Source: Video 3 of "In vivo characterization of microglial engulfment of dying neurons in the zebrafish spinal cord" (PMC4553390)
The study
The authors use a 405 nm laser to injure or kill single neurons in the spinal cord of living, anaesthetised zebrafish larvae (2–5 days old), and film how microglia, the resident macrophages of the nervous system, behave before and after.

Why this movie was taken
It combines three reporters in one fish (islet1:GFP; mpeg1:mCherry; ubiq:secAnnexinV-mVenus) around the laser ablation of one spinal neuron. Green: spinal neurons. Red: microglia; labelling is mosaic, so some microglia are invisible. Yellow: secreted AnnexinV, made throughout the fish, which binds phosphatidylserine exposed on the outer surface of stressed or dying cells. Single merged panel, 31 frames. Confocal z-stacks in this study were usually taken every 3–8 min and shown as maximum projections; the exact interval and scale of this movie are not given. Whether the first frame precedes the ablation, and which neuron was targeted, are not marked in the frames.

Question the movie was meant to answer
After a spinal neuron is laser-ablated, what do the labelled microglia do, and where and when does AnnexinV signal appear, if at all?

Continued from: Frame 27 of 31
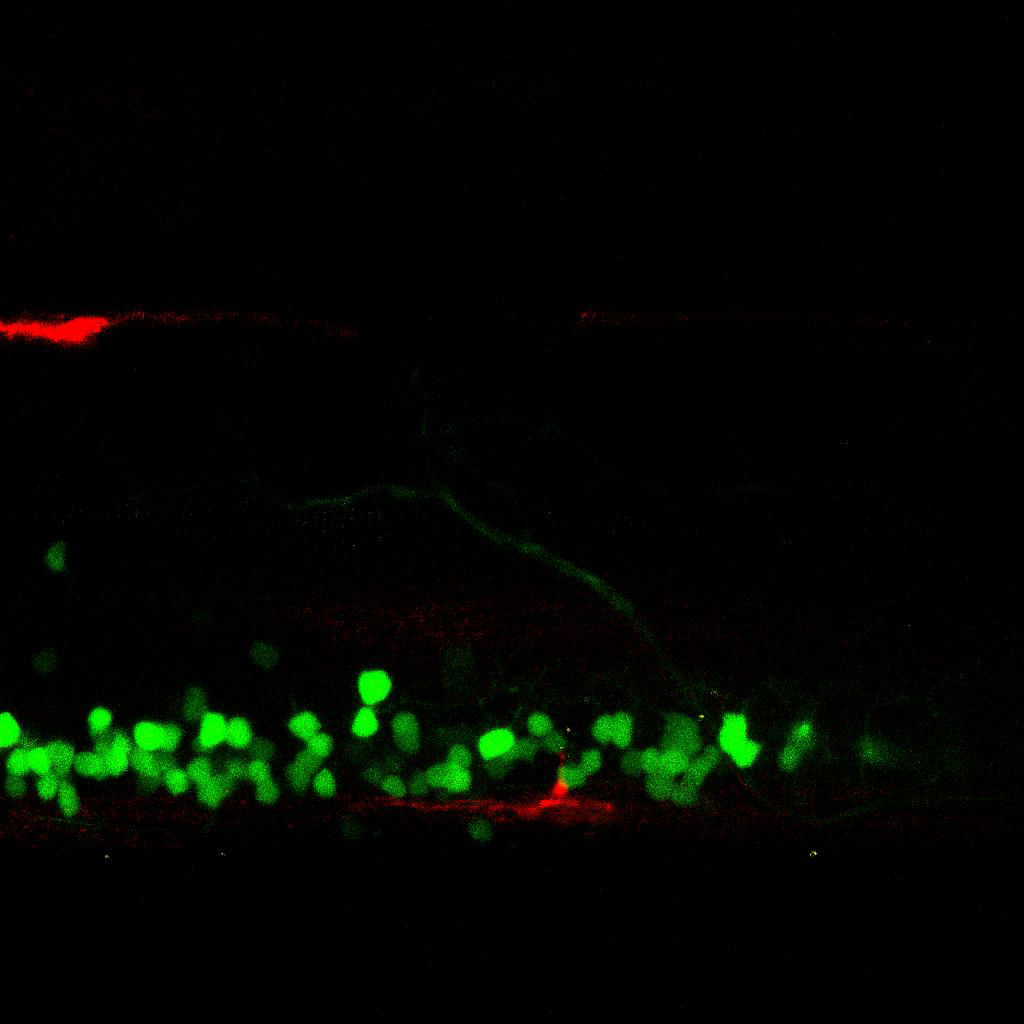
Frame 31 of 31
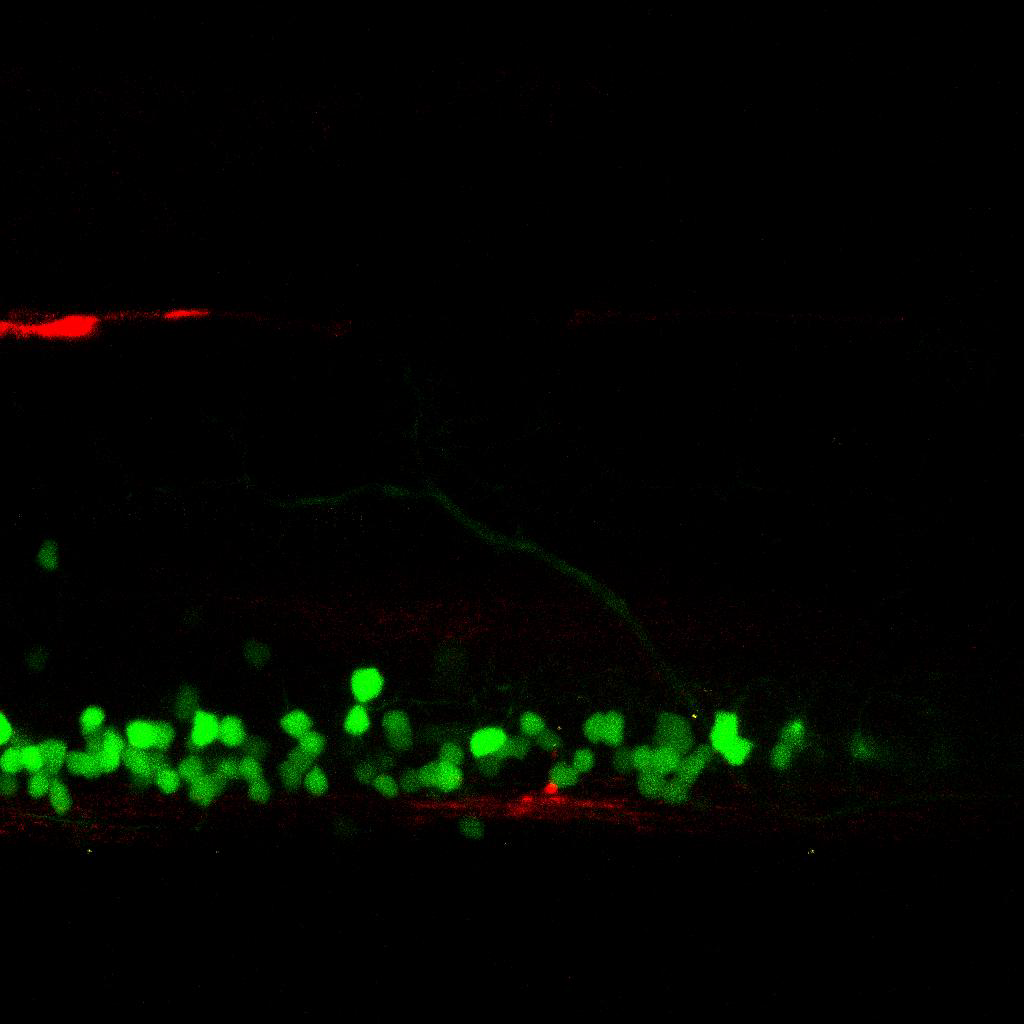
The microglia has almost finished retracting its phagocytic arm and is back to surveying along the ventral edge of the cord. Only a small rounded knob and a barely visible thread still point to the injured site, and the arm does not regrow, which supports the withdrawal inferred earlier. One ventral process shortens gradually, while the opposite one first retracts and then reappears as a thinner, fainter and longer branch. This alternation fits exploratory remodelling rather than migration. The cell's ventral part dims by less than a tenth, about as much as the neighbouring somata, so bleaching or a small depth change is enough to explain that; the arm dims by more, as expected if it is still emptying.

No AnnexinV patch returns at the site, and the persisting specks move with the tissue. Nearby neurons stay rounded and unlabelled. Across the movie, the microglia's arm arrived first, local AnnexinV signal appeared at its tip, condensed, moved a short way down the arm and vanished, and then the arm withdrew. That order fits engulfment and clearance of one dying neuron's remnants, but digestion itself was not shown.

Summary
Microglia survey the spinal cord with motile processes and clear dying cells, which can display phosphatidylserine as a removal signal. At frame 1 one labelled microglia lies along the ventral edge of the islet1:GFP column; frames 2 and 3 repeat that image. By frame 4, after a gap of unknown length, it has pushed one arm dorsally between somata, where bright neurons are no longer seen, the probable ablation site. The arm's head swells by frame 6 and then compacts, and a small AnnexinV-like spot, faint at frame 7, is clear on it by frame 8. This signal spreads into a granular patch by frame 11 and closes through a small ring into a ball, about half a soma across, by frame 15. At frame 17 it breaks into patches toward the cell body, and at frame 18 it is nearly gone, probably through internalisation and processing. The arm shrinks from then on, collapses at frame 24 and is nearly gone at frame 31, while the ventral processes keep remodelling. A GFP neuron that the arm overlaps throughout survives unchanged. At the study's usual 3–8 minute interval, frames 4–31 would span roughly 1.4–3.6 hours, but this movie's interval is not given.

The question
The movie answers partly. One labelled microglia sends an arm to the probable injury site (frame 4), holds it there and later withdraws it (frames 18–31). Convincing AnnexinV signal appears only at the arm's tip, first suggested at frame 7, clear from 8, compact at 15 and almost gone at 18. Visible AnnexinV therefore follows arrival, and no neighbouring soma gains a shell. The ablated neuron and ablation time are unmarked, and GFP is also lost from somata away from the arm, probably through a depth change. GFP and mVenus are hard to separate in the merge, and unlabelled microglia could contribute. Phosphatidylserine below detection could precede contact. Engulfment is likely; digestion is not shown.

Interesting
The microglia reaches the injury before AnnexinV is detectable. Another cue, such as ATP, may recruit it, with phosphatidylserine acting later in uptake, or AnnexinV may bind slowly. Zebrafish microglia are reported usually to engulf dying neurons before AnnexinV binds (PMC6096729), which fits. The order is fairly secure, its cause is not. Faster imaging with separate channels and P2Y12 inhibition would test this.

The cell body stays at the ventral edge while a single arm does the work, and the dorsal mpeg1 cells do not approach. In two other recordings of this study the responding microglia instead moves its whole body to the site and rounds up. In the zebrafish tectum most engulfments, about 70%, happen at branch tips, the rest at the cell body when the corpse is near (PMC9674339). Phagocytosis by process may preserve the microglia's territory. I am confident of the behaviour, not its purpose; ablating neurons at graded distances would show when the body moves.

The signal keeps its full strength until frame 17, then falls by about 97% in one frame. Muscle mVenus fades only gradually, and deeper somata partly return in frames 19–21 without the ball, so bleaching or focus alone are weak explanations. In the study's AnnexinV recording without labelled microglia (4 min per frame), label spreads over the whole soma and neurites, and about two thirds of the labelled area remains over an hour after its peak. Phagosome acidification is plausible, with moderate confidence; a pH-resistant AnnexinV fusion, a lysosomal marker or bafilomycin could separate quenching from degradation or movement out of the imaged depth.

